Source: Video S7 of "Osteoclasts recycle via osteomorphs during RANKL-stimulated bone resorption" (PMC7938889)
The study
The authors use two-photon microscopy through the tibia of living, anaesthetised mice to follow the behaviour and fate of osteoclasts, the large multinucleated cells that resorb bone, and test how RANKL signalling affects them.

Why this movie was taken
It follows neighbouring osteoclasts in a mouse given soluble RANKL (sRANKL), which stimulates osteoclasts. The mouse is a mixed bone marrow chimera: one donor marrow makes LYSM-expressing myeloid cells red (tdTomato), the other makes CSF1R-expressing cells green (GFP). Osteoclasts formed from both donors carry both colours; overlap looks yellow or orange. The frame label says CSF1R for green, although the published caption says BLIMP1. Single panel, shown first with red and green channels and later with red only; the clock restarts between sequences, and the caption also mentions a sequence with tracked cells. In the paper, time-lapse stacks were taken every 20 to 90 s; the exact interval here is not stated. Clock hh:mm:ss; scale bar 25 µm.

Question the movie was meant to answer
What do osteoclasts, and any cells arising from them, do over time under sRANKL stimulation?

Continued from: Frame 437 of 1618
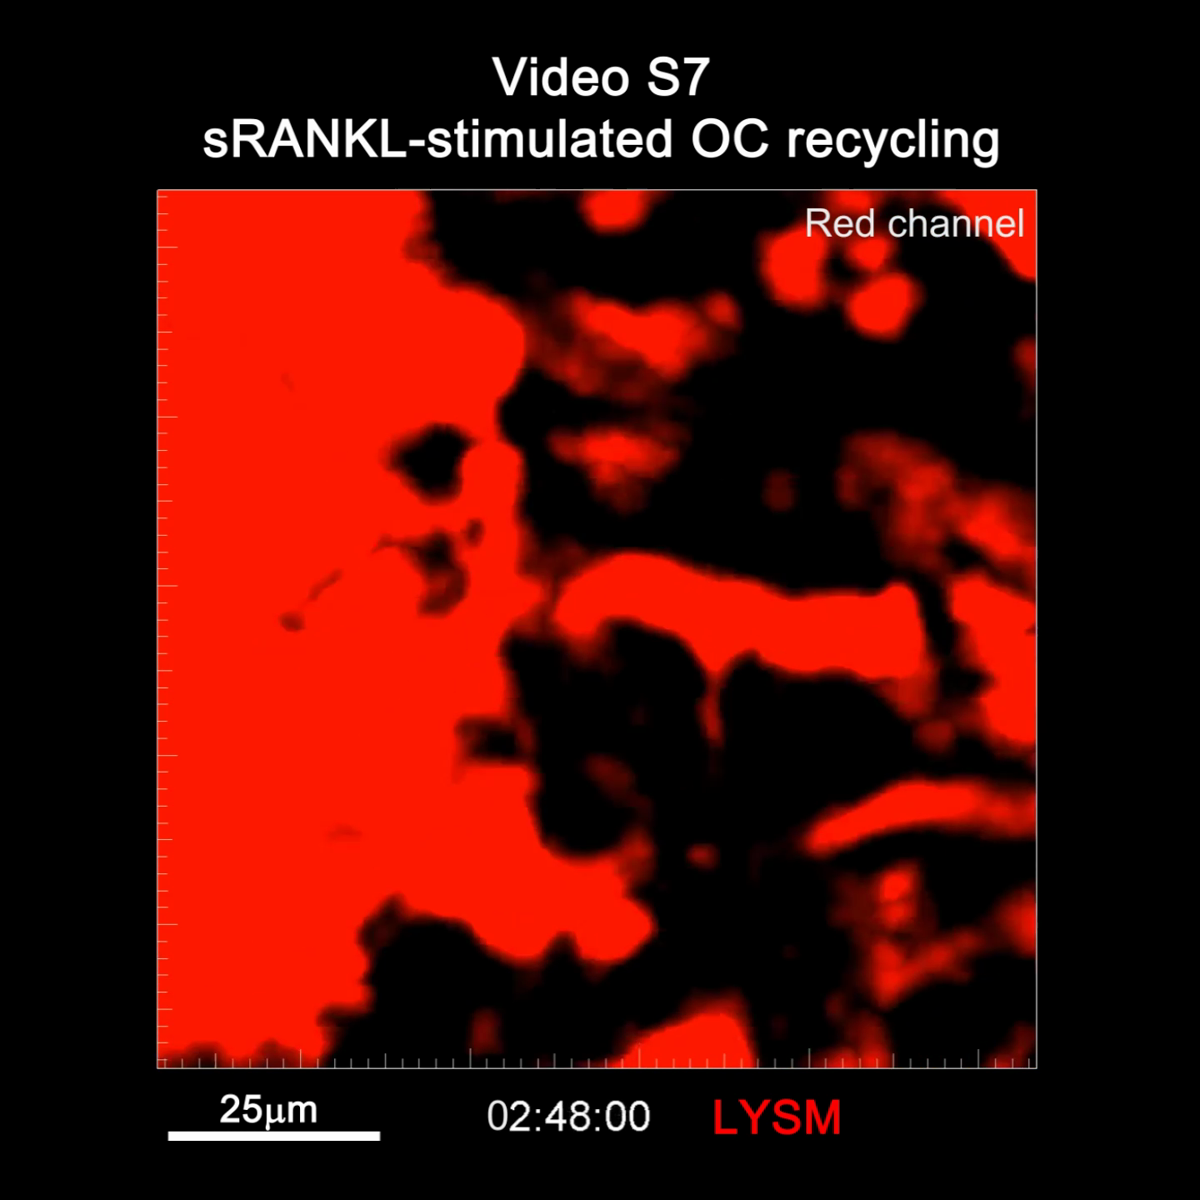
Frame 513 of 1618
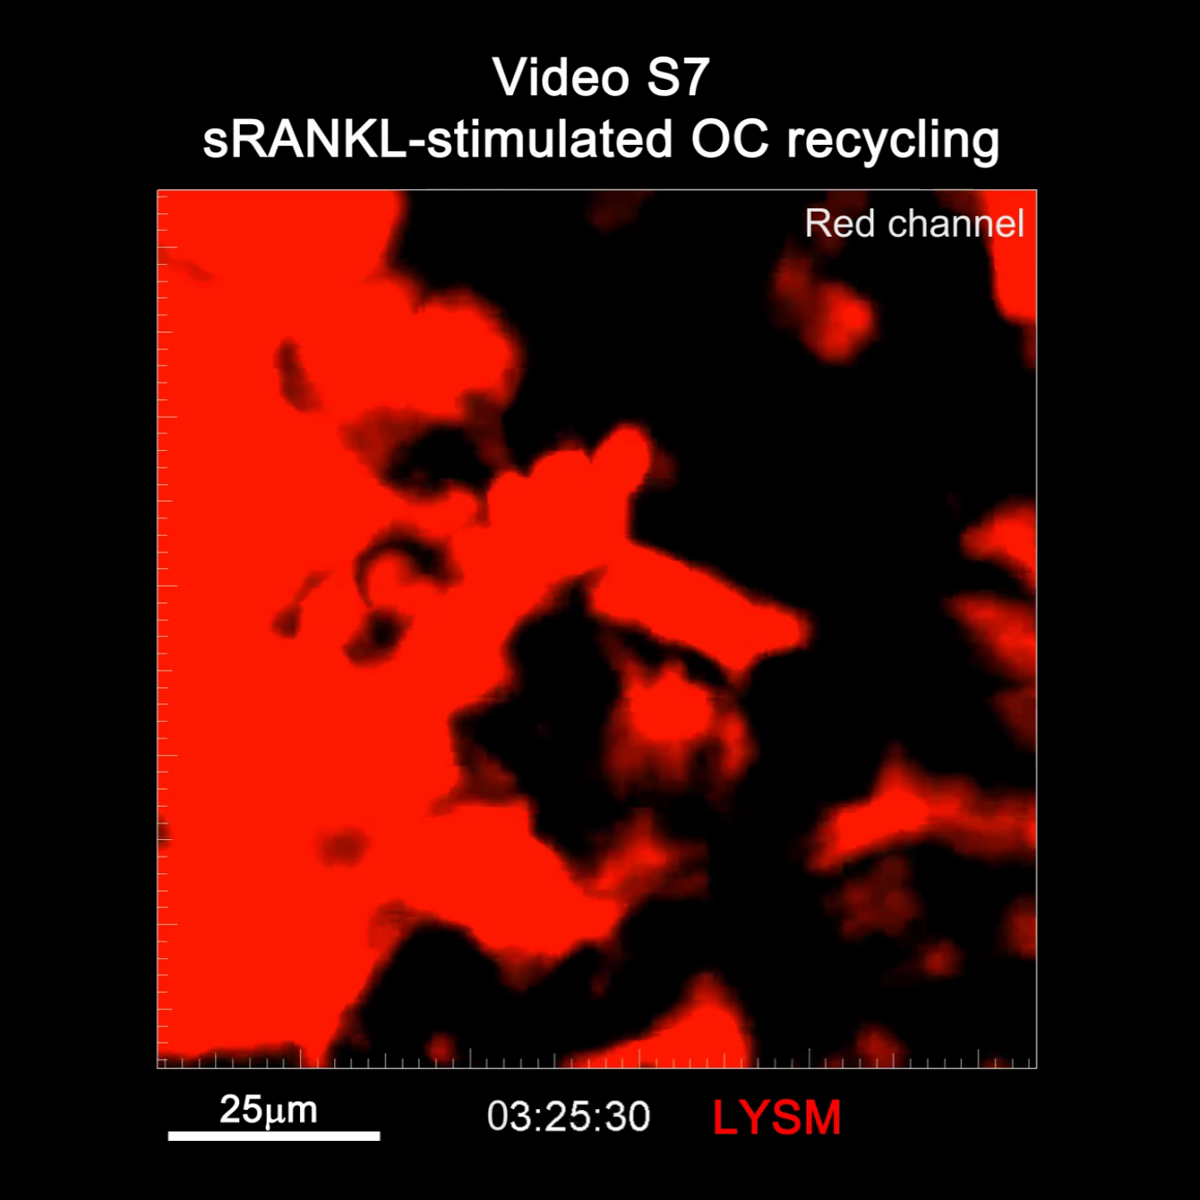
The released arm now rejoins the territory, making this the strongest candidate for re-fusion so far. At 2:55 its rounded near end stands clear of the left mass, and it is still parted at 3:01. By 3:07 a bridge joins them, and this broadens by 3:12 and persists to 3:25. Meanwhile the far tip retracts toward the territory, so the arm probably pulls itself in by actomyosin contraction, perhaps passing cytoplasm across. By 3:25 short knobs project from the junction and a notch marks the outer arm, so tight apposition without membrane fusion remains possible.

The round body's dark crescent has returned, along with the upper mass's crevice, so their loss by 2:48 was not completed fusion and probably reflected reversible contact or a focal shift. The band around the inner space has also thinned.

Beneath the arm, a dim LYSM-positive body brightens and becomes ragged. It could be a myeloid cell or osteoclast process spreading or entering the plane; its faint links to the arm do not establish fusion.

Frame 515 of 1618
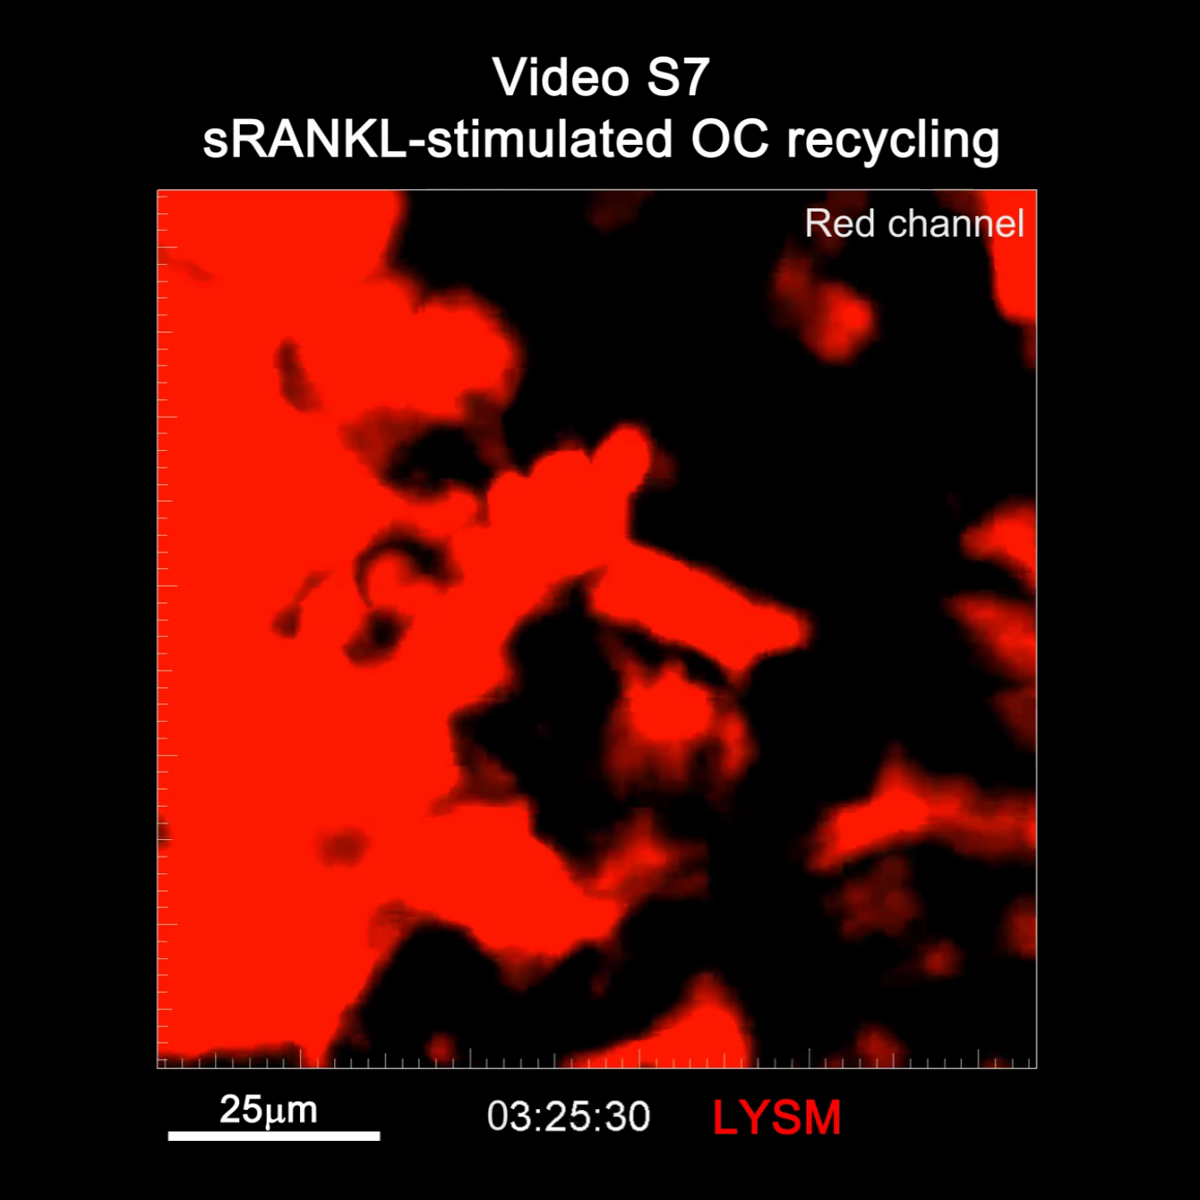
The osteoclast territory, the rejoined arm and the ragged LYSM-positive body beneath it are unchanged, and the clock stays at 3:25:30. This is the same moment held on screen, so it adds no evidence that the arm's new junction is stable.

At this moment the arm joins the left mass through a broad base, while a notch still marks off its outer part. The base could be cytoplasm shared after membrane fusion, or two cells pressed together with their border hidden by saturated tdTomato. The arm has already touched the territory and parted again once, at about 2:40, so contact alone is weak evidence. Re-fusion would gain support if the junction outlasts further movement and the arm loses its separate outline; a clean parting would favour reversible contact, though a fused cell could also divide again.

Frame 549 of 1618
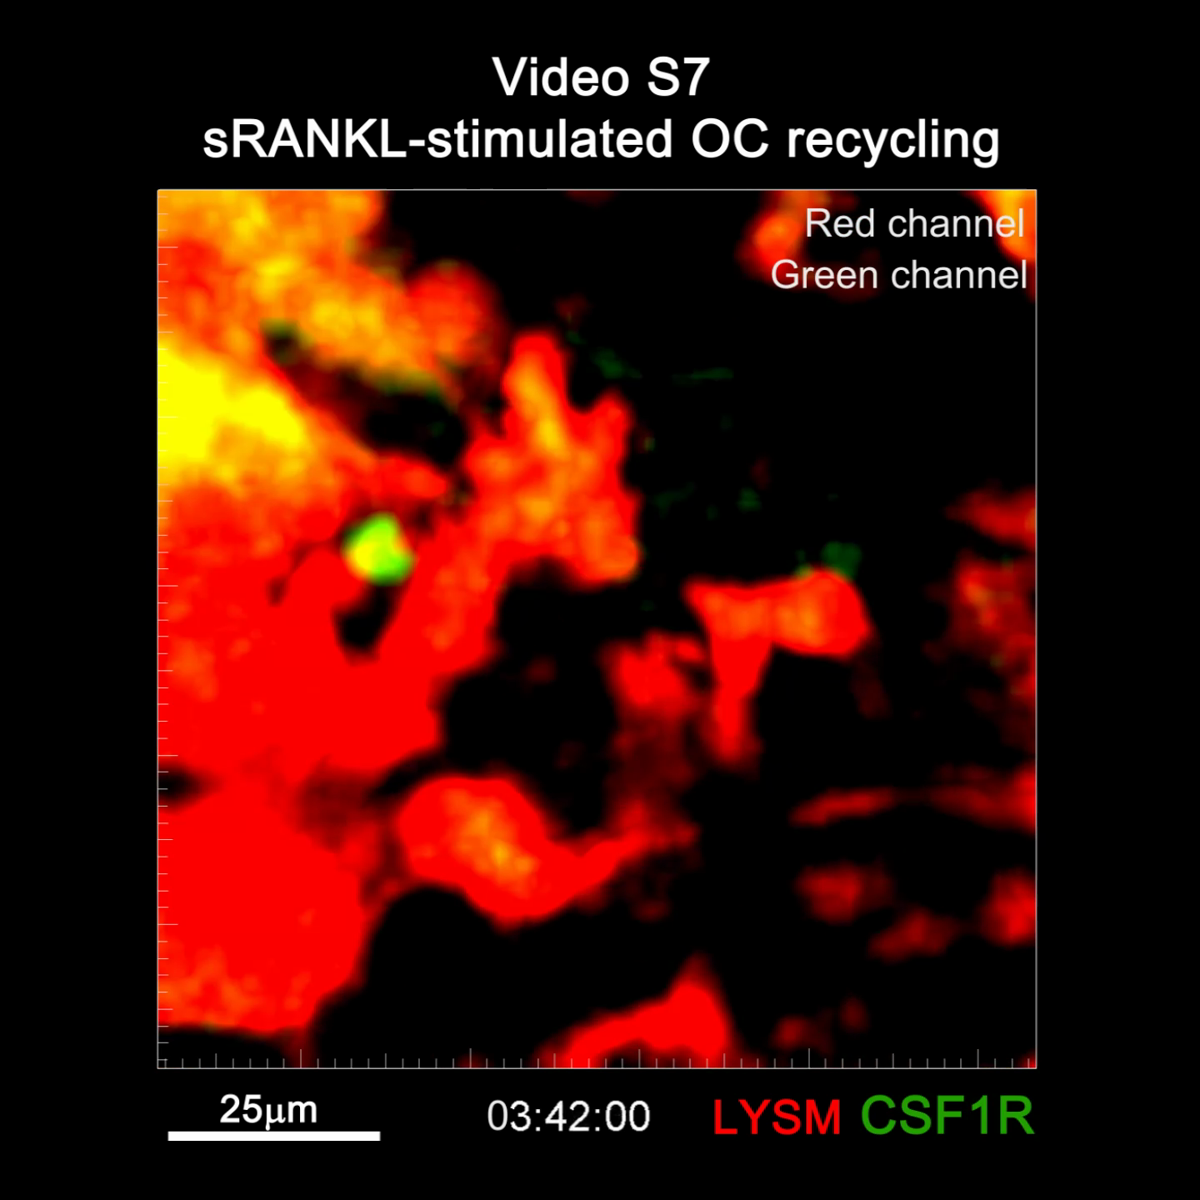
The arm has divided at its notch, but the moment of division was not caught: it goes from joined to parted in one step at 3:27, when the whole field also jumps about 3 µm and cells everywhere change more than usual, probably at a re-set of imaging. The gap then holds and widens from about 4 to 7-9 µm by 3:42 without another jump. The outer part becomes a compact body about 20 µm long with a process reaching down, while the inner part stays broadly joined to the left mass and keeps changing its lobes, probably by actin-driven protrusion. This is good evidence of separation, though two cells pressed together could also simply have parted.

The lower cell now detaches too. Its bright link to the left mass thins from about 10 µm at 3:31 to 3-4 µm by 3:40, leaving dim strands.

With CSF1R-GFP displayed again, the inner lobes, the released piece and the lower cell all carry both reporters. The angular lower cell had no detectable CSF1R-GFP at time zero, so if this is the same cell, it gained the reporter while joined, as fusion with a mixed-donor osteoclast would allow. A shift of plane or a swap of identity during contact could also explain it, and the adjacent left mass shows almost no CSF1R-GFP. A round body about 7 µm wide, probably the rimmed one, keeps concentrated CSF1R-GFP, arguing against its fusion.

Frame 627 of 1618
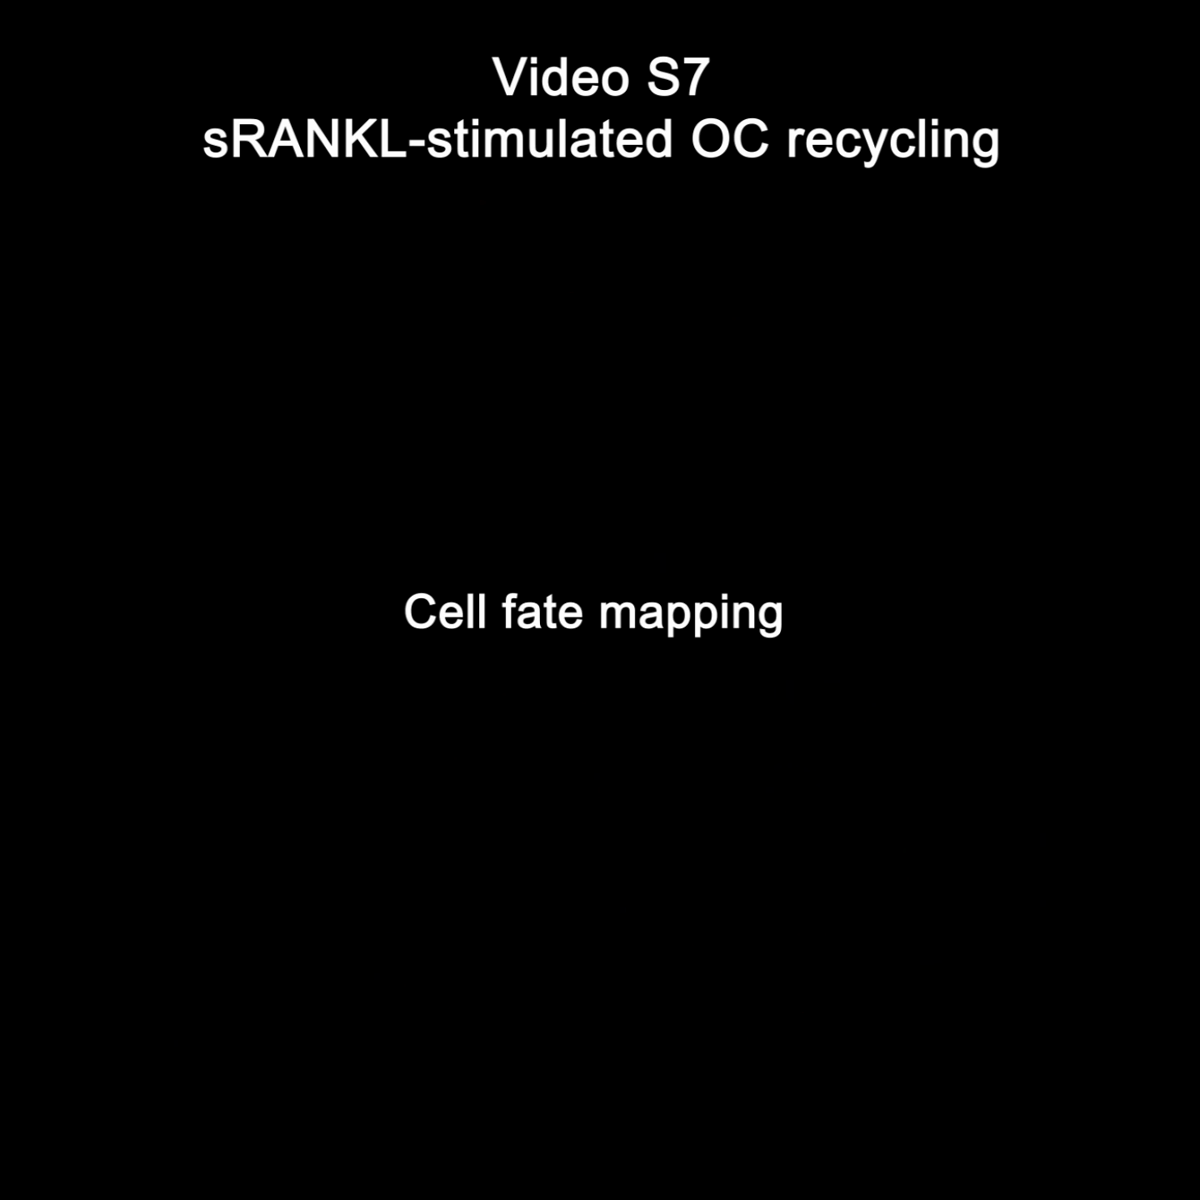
The osteoclasts show no further change: the clock stays at 3:42:00 with the same cell outlines, and then the cells give way to a title announcing cell fate mapping. No biological time can be read from this interval, so it does not show whether the latest separation lasts.

The first sequence therefore leaves the released double-labelled piece apart from the territory, the inner lobes still joined to the left mass, and the round body still rich in CSF1R-GFP. Over nearly four hours under sRANKL, the arm parted, rejoined and divided again, which fits a syncytium that sheds and takes back pieces, the "recycling" named in the movie's title. Separate motile cells that touch and part would look much the same.

Following individual cells could clarify which piece came from where, but tracks drawn on the same images would not by themselves prove shared cytoplasm.

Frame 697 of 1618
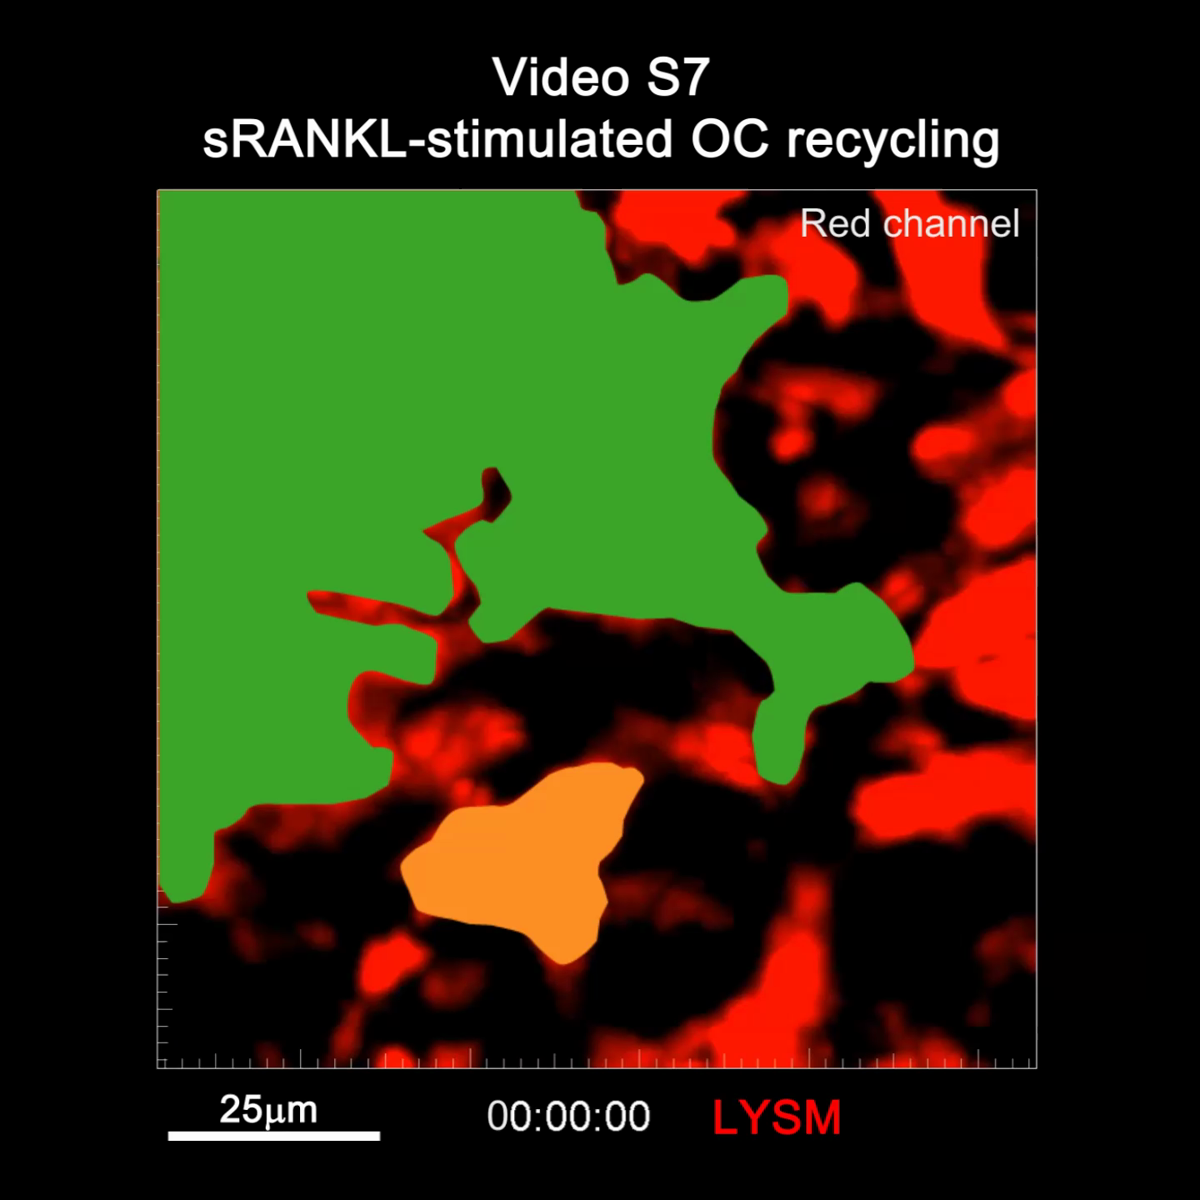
The osteoclasts are back at time zero of what looks like the same recording, so no new behaviour has occurred. What is new is the authors' reading of who is who: one fill assigns the whole territory, including the masses on both sides of the narrow cleft and the arm, to a single osteoclast at least 90 µm across, and another marks the angular LYSM cell beneath it, about 30 µm long, as a separate cell. The territory's fill is a drawn label and does not report CSF1R-GFP.

If that assignment is right, the arm's later parting would be fission, and the angular cell's later junction with the left mass could be fusion between two independent cells. The map assumes shared cytoplasm rather than showing it: saturated tdTomato hides internal borders, and the fill now covers them too. The dim LYSM-positive patches between the two cells remain unassigned, so they could be thin processes of either cell or separate myeloid cells.

